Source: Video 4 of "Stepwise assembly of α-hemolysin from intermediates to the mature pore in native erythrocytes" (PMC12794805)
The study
The authors add purified, recombinant α-hemolysin, a small pore-forming toxin from Staphylococcus aureus, to washed rabbit red blood cells. They study the shapes of the toxin assemblies on the cell membrane by cryo-EM and follow the cells themselves by light microscopy.

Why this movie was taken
It is one of three movies (Videos 4 to 6) cited for a closer look at the membrane of toxin-treated red cells, next to a still of untreated control cells. The cells have been given wild-type toxin. The frames are a single greyscale panel with no visible labels; they look like transmitted light (bright-field), matching a bright-field still in the paper, but the caption does not name the imaging mode. If so, grey levels show how the cells pass light and not a fluorescent marker. The toxin dose for this movie, the time since toxin addition, the frame interval and the scale are not stated. Many frames in the file are repeats.

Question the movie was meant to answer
Do the shape, outline and appearance of red blood cells change after toxin treatment, and if so, how?

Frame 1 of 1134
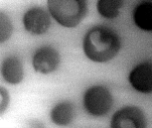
Rabbit red cells are bags of concentrated haemoglobin without a nucleus, bounded by a lipid bilayer anchored to a spectrin-actin skeleton. Excess membrane relative to volume lets the resting cell form a biconcave disc, while ion pumps offset the osmotic pull of haemoglobin. From other work, α-hemolysin monomers bind the membrane and assemble into heptameric pores about 1–2 nm wide, which pass ions and small molecules but not haemoglobin. Potassium would leave, while sodium, calcium and water could enter, so cells may crenate, round up or swell until they lyse. The movie asks which of these shape changes appear.

The population is already mixed. A few larger cells keep a disc's thin, pale centre, and one has an irregular, lopsided hollow, suggesting a folded or cupped membrane. Many others are smaller, rounded and evenly dark, as expected of spherocyte-like cells that have lost their dimple; two of these carry faint pale spots, possibly surface bumps or pits. All clearly visible cells still look dark, so they probably retain much of their haemoglobin, though uneven illumination prevents comparing content between cells. Toxin may already be acting, but washing, contact with glass, tilt or focus could also produce these shapes; one frame cannot decide.

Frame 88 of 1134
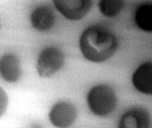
The cells are drifting and turning in suspension, and most of the change looks like rotation of bodies that are not simple spheres. One small cell widens and pales early in the interval while the speckled cell later narrows and darkens, as expected if flattened cells turn face-on or edge-on. Swelling or shrinkage, or focus, could contribute. My earlier "spherocyte-like" label is therefore too firm for these two.

One cell changes more distinctively: its rounded outline develops a blunt corner, and its pale patch shifts to that edge. The membrane there may be drawn out or folded over a thinner layer of haemoglobin, either newly deformed or only now turned into profile. The cupped cell's hollow also narrows into a sharper crease, consistent with a deepening fold or a changing tilt.

No followed cell fades to a ghost, so there is no sign of lysis here. Toxin pores could be shifting ions and water and loading the skeleton unevenly, but these frames do not show that directly.

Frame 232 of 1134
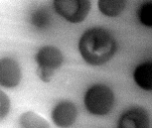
The cell with the blunt corner now resolves into two parts: a compact, rounded, haemoglobin-rich body and a paler, crumpled lobe still attached to it. The lobe first appears as a ragged skirt and then loses part of its width: at about frames 143–155 a tiny pale knob at its free edge is drawn away, and a similar speck lies free beside it later. What remains has a pointed tip and ends as a longer, blunt projection. This strengthens the idea of drawn-out or folded membrane over little haemoglobin, and the lobe may be shedding small, haemoglobin-poor fragments, although a passing speck is possible. If the body is rounding up, its surplus membrane has to go somewhere, and the lobe may hold it. From other work, calcium entry can loosen membrane from the spectrin skeleton and promote blebbing; toxin pores could do this here, but rotation exposing an older lobe remains possible.

The cupped cell keeps its hollow while the crease shortens and its outline looks rounder, which favours tilt over the steadily deepening fold I suggested earlier. The formerly speckled cell blurs and fades at its edges, more likely leaving focus than lysing. The other cells stay dark and smooth, so the strong deformation is confined to one cell.

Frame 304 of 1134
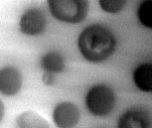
The deformed cell keeps its two-part form, and its pale lobe rounds off. The ragged, tapering projection becomes a blunt, sac-like bulb by the first third of the interval, with a darker streak between paler zones. It then narrows and sits more distinctly below the body. The lobe travels with the body throughout, so a lasting attachment is likelier than a chance overlap with a loose fragment. Membrane freed from its spectrin support would tend to round up like this, and the pale interior fits a bleb or folded sac holding little haemoglobin. The body looks smaller and darker by the end, but its edge also blurs, so tilt or focus could explain that as well as shrinkage. No pinching off is seen.

The formerly speckled cell regains a sharp, dark outline late on, confirming that it had left focus and had not lysed. The cupped cell holds its irregular hollow, so that deformation is persistent, and the smooth round cells show no clear progression.

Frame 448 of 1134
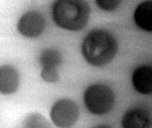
The lobe of the two-part cell fills out and now seems to share the body's haemoglobin. It changes from a pale, streaked sac to an evenly grey, rounded bulb, then widens, and the narrow junction becomes a broad waist. An open neck would let haemoglobin pass into a bleb, so my earlier picture of a nearly haemoglobin-free sac now looks doubtful. However, the lobe's edge sharpens as the body blurs, so tilt could also lengthen the light path through the lobe. It does not pinch off.

The formerly speckled cell shows its pale spots once more early on, then becomes smooth by about frame 390 while its outline stays sharp, so the spots are not simply blurred away. In electroporated red cells, leakage first raises surface spicules, which swelling then smooths out before lysis (PMC10097772). Toxin pores could drive a similar course here, but the cell ends no wider than it was near the start, and turning could hide the spots.

The cupped cell's hollow breaks into smaller pale pockets late on, while its outline becomes slightly smaller. The neighbouring disc's hollow ends as a small, round pit inside a thick rim, and a second disc, cut by the edge of the field, has its pale centre narrow to a dim streak. Water entry could fill such dimples, but tilt or focus remains possible. No lysis is seen.

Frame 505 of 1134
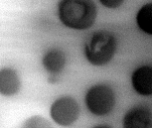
The formerly speckled cell, now smooth and rounded, is lost from view, the first probable lysis in this movie. It stays dark and sharp until about frame 459, then its outline shrinks and blurs and its absorbance halves within roughly 14 frames. By frame 485 only a broad, faint shadow remains, which thins further by the end. A cell whose membrane fails could spill its haemoglobin like this, as a cloud that disperses and leaves a ghost too transparent to see here. The same cell blurred and returned earlier, but then it kept a dark core for about a hundred frames; now it fades almost into the medium while its neighbours stay sharp. No tear or ghost is visible, so a rapid departure from focus is less likely but not excluded.

The cupped cell's rim thins on one side until its hollow nearly opens to the outside, while its outline narrows. This suggests a fold turned into profile or local loss of haemoglobin thickness, and argues against dimple filling.

The two-part cell's lobe narrows and pales as its body sharpens, so the filling I proposed was probably largely tilt or focus. Retraction is possible, but some attachment persists.

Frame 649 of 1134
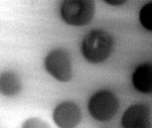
The two-part cell loses its waist and becomes a single, smooth, pear-shaped body. Its faded lobe first darkens again, so the retraction I suggested at frame 505 was probably wrong. The body then blurs, and the lobe broadens until both parts share one edge and an even grey. This fits a lobe continuous with the cell, with haemoglobin moving freely between them, and argues against a stuck fragment. The membrane may have relaxed as the neck opened, with toxin-driven water entry as one possible push, but a flattened, tapered cell turning face-on would look similar.

The cupped cell's hollow shrinks to a short slit while its rim closes and its outline rounds. Its mouth could be closing as the cell swells, but this hollow has changed reversibly before, so tilt remains likely. The second disc, at the edge of the field, loses the last of its dim centre by about frame 630 and ends evenly dark and smooth, as expected if its dimple fills, although only part of it is in view.

The vanished cell's faint shadow disperses and no cell returns, which strengthens lysis. The remaining smooth cells stay intact.

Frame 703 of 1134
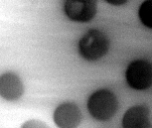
The pear-shaped cell, formerly two-part, very probably lyses. Its smooth outline first narrows slightly, then the whole cell gives way abruptly to an edgeless shadow in the same place, which thins into the medium within a few more frames. Nearby cells stay sharp, so this looks more like haemoglobin spilling and diffusing away than a cell leaving focus. The ghost left behind would be nearly transparent here, and none is visible.

α-Hemolysin pores are too narrow for haemoglobin, so such sudden release probably needs a larger membrane tear. In other work, ions and water enter through the pores until osmotic swelling breaks the membrane. The lost waist at frame 649 could have been late swelling, but the slight narrowing just before loss does not show a simple final expansion. The similar disappearance at frame 505 now looks more like lysis too.

The cupped cell persists; its slit shifts toward the rim and its outline gains a blunt shoulder, through deformation or turning. The smooth cells remain intact, so lysis is staggered between cells.

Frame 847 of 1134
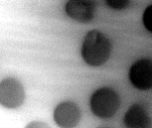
The cupped cell becomes egg-shaped, with its fold now at the narrow end. Its slit moves to the rim and for a while lies inside a small, dark-edged bump, then fades to a shallow pale streak. The cell lengthens while its width hardly changes, so a cup turning into side view could explain this, as could membrane drawn out around the fold as water enters. The two-part cell also began with a blunt corner and a pale patch at its edge and later very probably lysed, but this cell forms no separate lobe and keeps its dark contents.

The neighbouring disc's pit spreads into a broad, mottled pale area and its outline narrows, which argues against steady dimple filling and suits tilt or a changing fold. The former disc at the edge of the field, which had lost its hollow, narrows to a blurred, blunt point, so it has not become a true sphere.

The other smooth cells barely change, and none lyses. Toxin damage probably remains uneven between cells, or some simply still compensate for their pores.

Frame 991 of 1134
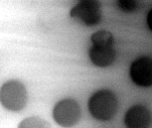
The cupped cell now divides into a rounded, haemoglobin-rich body and a paler lobe that carries its old fold. The egg-shaped outline first narrows, then pinches in at its sides from mid-interval, and a clear waist remains at the end while the pale streak widens inside the lobe. This overturns my frame 847 contrast with the earlier two-part cell, which looked similar before it very probably lysed. Membrane around the fold may be bulging where its skeleton is weakened, perhaps through calcium entering by toxin pores. Turning of an already lobed cup could also expose the waist, and the resemblance does not show that lysis must follow.

The neighbouring disc's mottled pale area opens to its edge, leaving a dark, hooked projection beside a notch. A bent or folded disc seen increasingly in profile would darken like this, though its rim may also be deforming.

A faint, cell-sized outline, barely darker than the medium, appears in the open space near where the first cell was lost. It is probably a haemoglobin-depleted ghost, possibly of that cell, but it cannot be followed back to it.

The pointed cell looks round again, favouring reorientation. The other smooth cells stay intact, and none lyses.

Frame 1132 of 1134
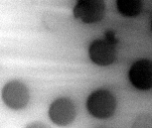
The former disc at the edge of the field, already without its hollow, now loses its haemoglobin. It fades steadily from about frame 1010, its absorbance halving in about 40 frames, and nearly matches the medium by the end. Its outline stays as crisp for its contrast as before and a neighbouring smooth cell does not pale, so defocus is unlikely. This is a third probable lysis, but a slow one: haemoglobin seems to leak from a persisting envelope, perhaps through a smaller hole than in the two abrupt losses. In hypotonic ghosts the lytic hole is 10–20 nm in radius, enough for haemoglobin (PMC10097772), which α-hemolysin pores are too narrow to pass.

The cupped cell keeps its rounded, haemoglobin-rich body while its lobe shrinks to a small, dark, knobbed outgrowth. The pale fold opens to the edge, leaving a hook, then the lobe narrows sharply late on. A thin-walled fold may be crumpling as the body rounds up, though a lobe turning edge-on would look similar. It neither pinches off nor lyses.

The neighbouring disc's notch becomes shallow and its outline rounds, through turning or swelling. The faint outline in the open medium sharpens into a ring, which strengthens its reading as a ghost. The other round cells stay dark and smooth, so damage remains uneven to the end.

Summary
Rabbit red cells are haemoglobin-filled membrane bags on a spectrin skeleton, and ion pumps normally hold their volume. From other work, α-hemolysin pores pass ions but not haemoglobin, so osmotic swelling can end in rupture. The frame interval is unknown, so times are frame numbers.

At frame 1 the cells were a mixture of discs, a cupped cell and rounded cells, two of them with pale spots. One spotted cell became smooth (by about 390), then disappeared within about 25 frames from 459, probably by lysis. The other developed a body with a paler lobe (232–304), merged into a pear shape (649), then very probably lysed abruptly (671–679). A disc at the edge of the field lost its hollow (by about 630), then slowly lost its haemoglobin inside a persisting outline (1010–1130). The cupped cell became egg-shaped (847), then lobed (991), then rounded with a small dark outgrowth (1132).

Seen end to end, the cupped cell and two trackable discs all lose their pale centres. The cup's radius falls by about a quarter as its centre darkens. I often favoured tilt in single intervals, but this lasting, shared direction suggests real rounding. Folded or cupped cells in the companion toxin movies (Videos 5 and 6) also end as rounder bodies with a projection. Several smooth cells barely changed.

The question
The movie answers partly. Shape and outline do change: hollows are lost, and two cells form a body with a lobe (304, 991–1132). Appearance changes too: spots disappear from one cell, cup and discs darken, and three cells lose haemoglobin, two abruptly and one slowly. A faint outline from about frame 900, a ring by 1132, is probably a ghost.

The movie cannot show that toxin caused each change. It includes no control cells, dose, time since addition or pre-toxin frames. Cells also drift, turn and leave focus, so individual lobes and narrowings stay ambiguous, and pores are not visible here.

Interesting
1. The two cells lost abruptly are the two with pale spots at frame 1, and one became smooth before it failed. Electroporated red cells pass from spiculated to smooth and swollen before lysing (PMC10097772), so spots may mark cells already leaking. The third loss, a former disc, had no clear spots, so they are not required. Confidence is low. Test: score surface texture in many cells before toxin and follow each to lysis.

2. Haemoglobin loss came at two speeds: absorbance halved in about 10–14 frames in the abrupt losses but about 40 in the slow one, whose outline remained. A smooth cell in Video 5 also fades slowly inside its outline. Lytic holes may differ in size or lifetime. Neither abruptly lost cell clearly enlarged overall first, so local skeletal weakness may matter as well as swelling. Confidence is moderate for the two speeds, low for the cause. Test: volume imaging with labelled toxin and tracers of several sizes, with or without an osmotic protectant.

3. Two cells formed a rounded body with a lobe; one lobe may have shed small pale fragments (about 143–207) and merged before probable lysis, the other persisted. Lobes may store surplus membrane or mark detachment from spectrin. Confidence is moderate for the form, low for the cause. Test: image membrane and spectrin labels together, with and without external calcium.

